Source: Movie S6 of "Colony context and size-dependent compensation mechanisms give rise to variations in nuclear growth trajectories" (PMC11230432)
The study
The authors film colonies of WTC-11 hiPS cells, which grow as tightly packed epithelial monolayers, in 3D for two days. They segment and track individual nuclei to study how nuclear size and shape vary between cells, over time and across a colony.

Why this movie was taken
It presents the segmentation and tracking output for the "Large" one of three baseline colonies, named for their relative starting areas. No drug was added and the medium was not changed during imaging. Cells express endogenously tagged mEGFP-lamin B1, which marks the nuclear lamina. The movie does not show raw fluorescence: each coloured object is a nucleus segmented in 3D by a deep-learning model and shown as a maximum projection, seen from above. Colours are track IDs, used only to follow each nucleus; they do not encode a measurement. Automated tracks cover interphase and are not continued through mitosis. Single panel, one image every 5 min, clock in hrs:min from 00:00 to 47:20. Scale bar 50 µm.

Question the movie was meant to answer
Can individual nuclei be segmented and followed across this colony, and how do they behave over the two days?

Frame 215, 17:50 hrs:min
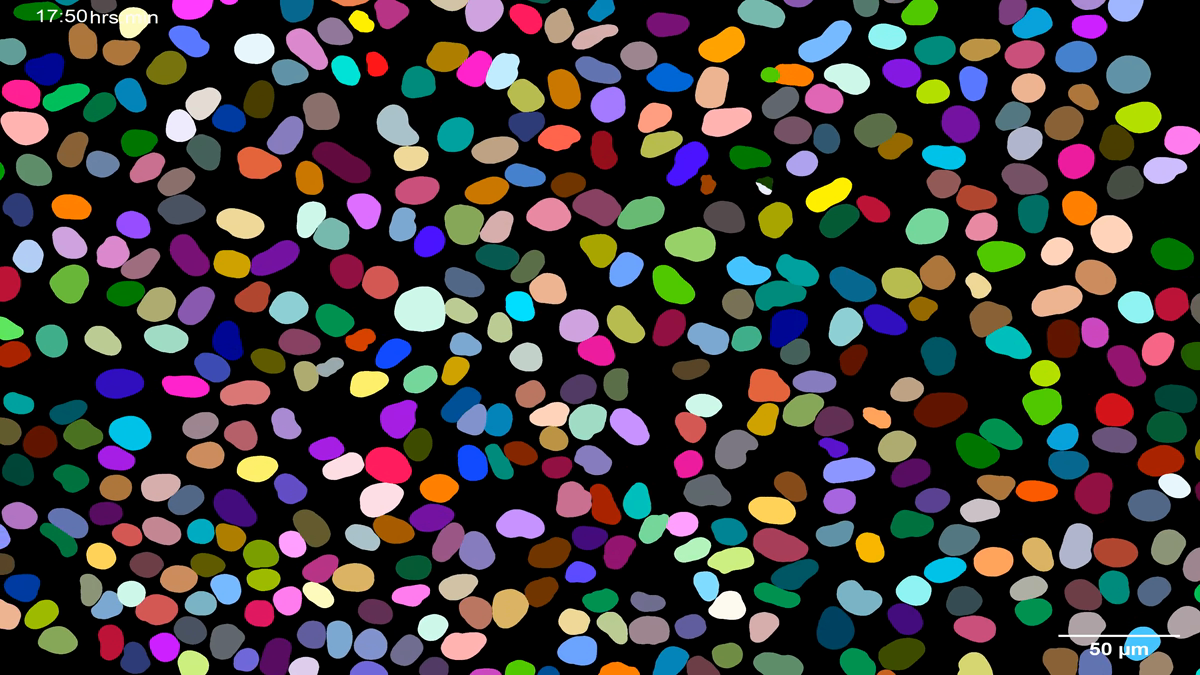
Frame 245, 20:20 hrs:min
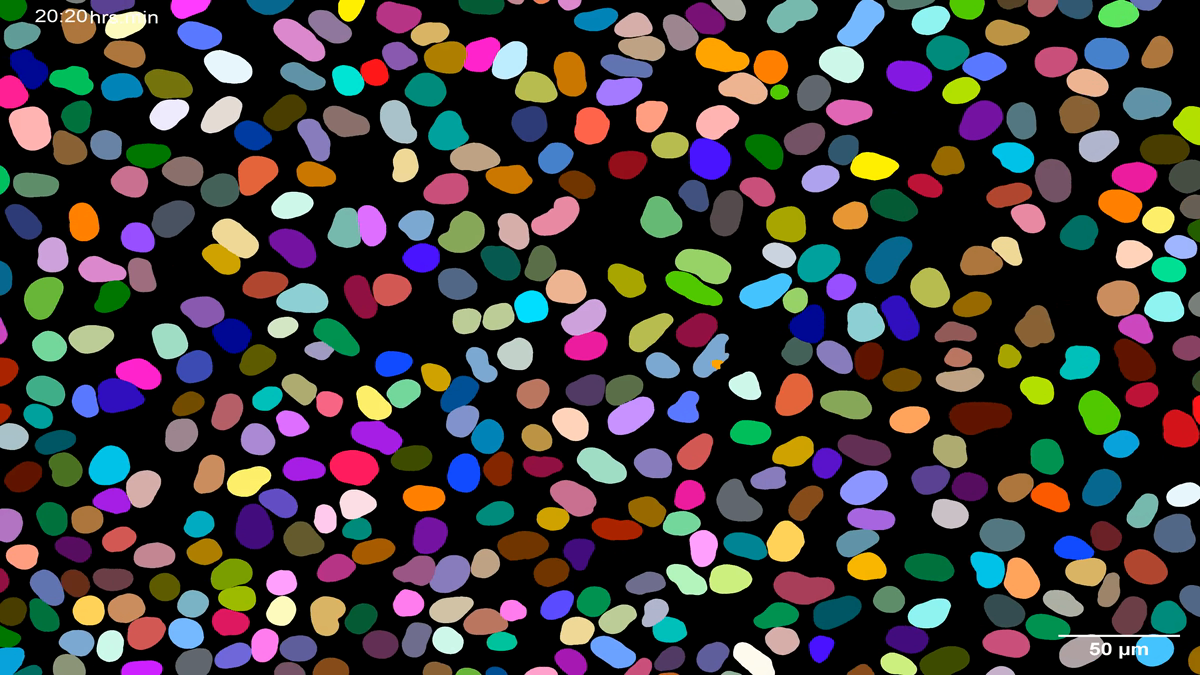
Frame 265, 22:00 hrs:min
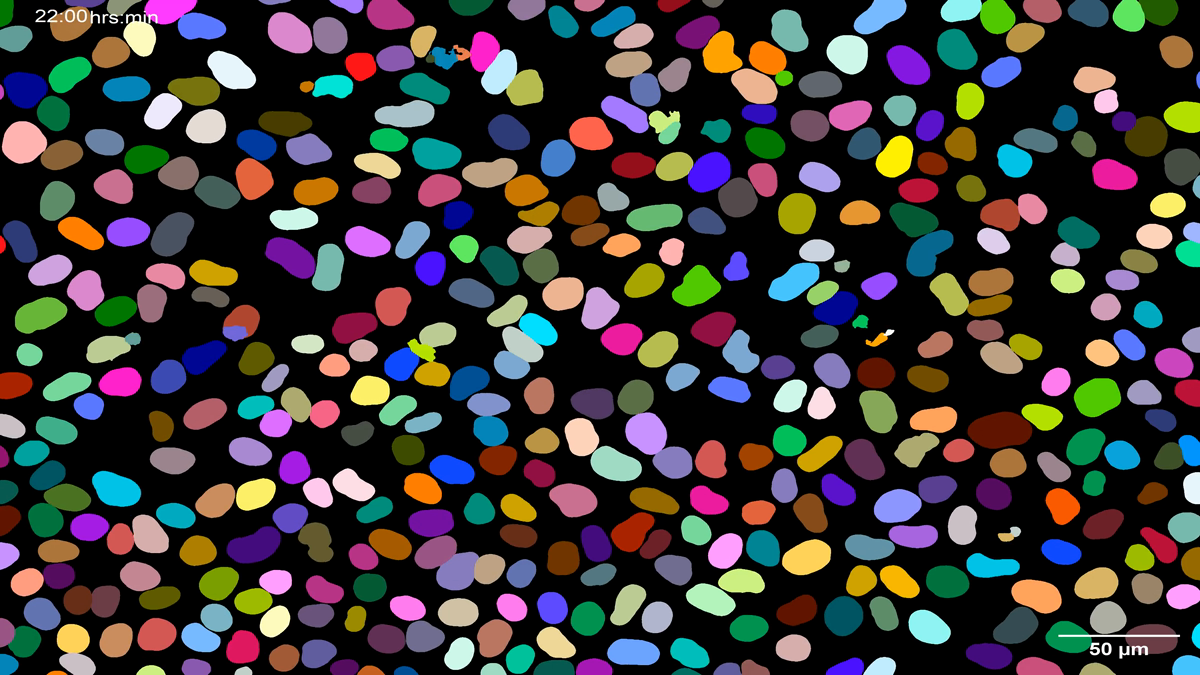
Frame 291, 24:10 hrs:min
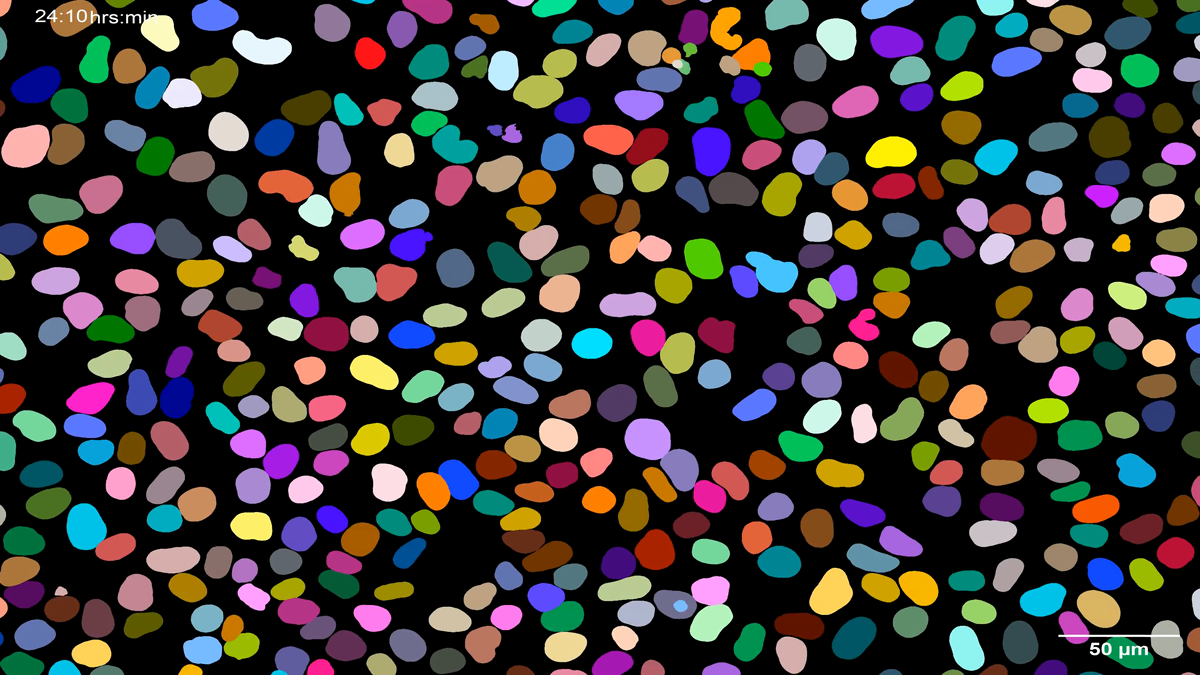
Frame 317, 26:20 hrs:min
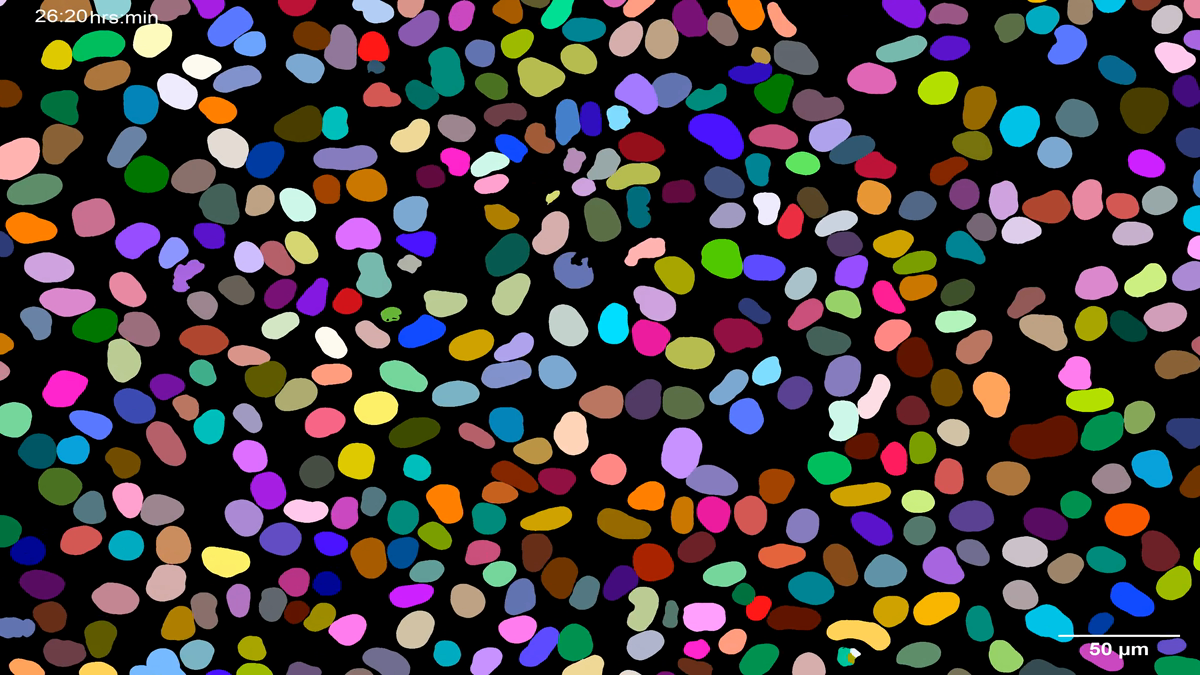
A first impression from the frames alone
Very large nuclei often enter mitosis but leave no surviving daughters. Six of the largest nuclei break down their lamina. According to the notes' paired lamin and bright-field images, four of these cells then bleb without surviving daughters and two divide. The left-of-centre cell briefly forms two crumpled lamin bodies before it collapses, so failure can come at mitotic exit as well as during mitosis. The cells are apparently not blocked in interphase: they grow, attempt division and die there. Human pluripotent cells are known to undergo apoptosis readily when mitosis stalls. Excess DNA or centrosomes from an earlier failed division is my inference. If it holds, mitosis acts as a size- or ploidy-linked filter that removes abnormal cells from an unperturbed colony. Six chosen cells is a small, selected sample.

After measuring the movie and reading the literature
Giant nuclei often die while dividing
In one untreated human stem-cell colony, 5 of 11 clearly scorable cells with very large nuclei began to divide but left no surviving daughters, against none of 22 dividing cells with ordinary-sized nuclei; a second colony, with few such giants, did not show it.

The first reader's description holds. Five of the six nuclei have about twice the projected area of a typical nucleus about to divide; the sixth is smaller. In paired lamin and bright-field images each folds, loses its lamina and leaves dispersed lamin around a dark chromosome zone, as ordinary mitoses do. Four then bleb and leave no nuclei. Three collapse with no daughter envelopes; one (frame 239) first forms two crumpled bodies that fall apart. Two (337, 501) leave two nuclei. Bright-field texture rises in the four deaths and stays flat in 337, so the loss is not a segmentation effect.

I then ranked all track-ends by area. Of giants of about 1600 px or more, 5 of 11 clearly scorable ones were lost and 6 divided; two more were uncertain. Of 24 random mid-sized controls, 22 divided, one fragmented in interphase and one was mis-measured. Fisher p is 0.002 to 0.011 depending on how doubtful cases are placed. Scoring was not blind. Two results count against generality: in the Medium colony none of the 14 largest died before forming daughters, though only one was over 2000 px, and all five clear losses here end by frame 427 while four of six dividing giants end at 487 or later.

So the association is seen in one colony, and any filter is leaky. The cause is untested. Excess DNA is the reader's inference: no DNA or spindle label exists, the paper's outliers start from ordinary volumes, and the one binucleate cell seen gave at least three nuclei rather than dying. Long mitotic arrest is not the trigger in the deaths seen: the four in-mitosis losses came about 10-40 min after breakdown, whereas the two longest mitoses ended in division.

Most of this is in print. Fig S6 reports 53 long-growing nuclei, some very large, of which 11 died and 21 had dying daughters. In Movie S11 the six lost or probably lost giants sampled are grey just before their end and the dividing ones coloured, which fits the authors' own death filter. Death in mitosis as a safeguard in human pluripotent cells is also published (PMC6411485). What I did not find stated is that some giants die after lamin breakdown and before daughter nuclei form, on a near-normal mitotic timescale: a modest refinement, based on four cells. I did not open Fig 3 or the Small colony.

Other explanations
1. Damage or replication stress lengthens interphase (hence size) and the cell dies on entering mitosis. For: the paper's outliers start from ordinary volumes (Fig S6B), which argues against most being born tetraploid. Against: no damage marker; untested. About 0.45, and compatible with excess DNA.
2. Interphase apoptosis misread as mitosis. Against: folding, dispersed lamin and dark chromosome zone match controls; 239 reached two daughter bodies. About 0.07.
3. Segmentation merges. True for two items on my list (247/718, 533/771), not for the six, which are single nuclei in raw lamin. About 0.02.
4. Flat rather than voluminous nuclei. Five of the six areas are about twice the median, but height could not be read because four of the six are grey in Movie S11 just before loss. About 0.15.
5. Time, crowding, debris or phototoxicity. Neighbours divide, but losses and divisions are unevenly spread in time. About 0.15.

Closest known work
PMC11230432 (source; opened): same cells and same association; differs in placing deaths in interphase or in daughters. PMC6411485 (opened): H2B imaging of untreated hPSCs; mitosis ~29 min, >30% abnormal mitoses, death during division seen; rapid apoptosis on mitotic arrest and after aurora-B-inhibitor-induced abnormal mitosis; proposed as a genome safeguard. Same filter idea; no selection by nuclear size. Left as new: several giants (4 clear cases) die after lamin breakdown and before daughter nuclei, on a near-normal mitotic timescale, in an untreated colony. Abstracts only, not opened: PMC4110749 (hESC daughter death), PMC3208627 (tetraploid fates and multipolar mitosis), PMC12550545 (mitotic duration review).

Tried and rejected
Ranking by projected area was contaminated by merges, debris and a binucleate cell and needed checking by eye. Height from Movie S11 could not be read for most dying giants. Prolonged arrest as the trigger: not supported. Excess DNA: not testable; the one binucleate cell (329) gave at least three nuclei and was not lost. Medium colony: no in-mitosis deaths among 14. Small colony not opened; no blind scoring; nucleus 505 (1572 px, fragmenting daughters) fell below the size cut and was not counted.

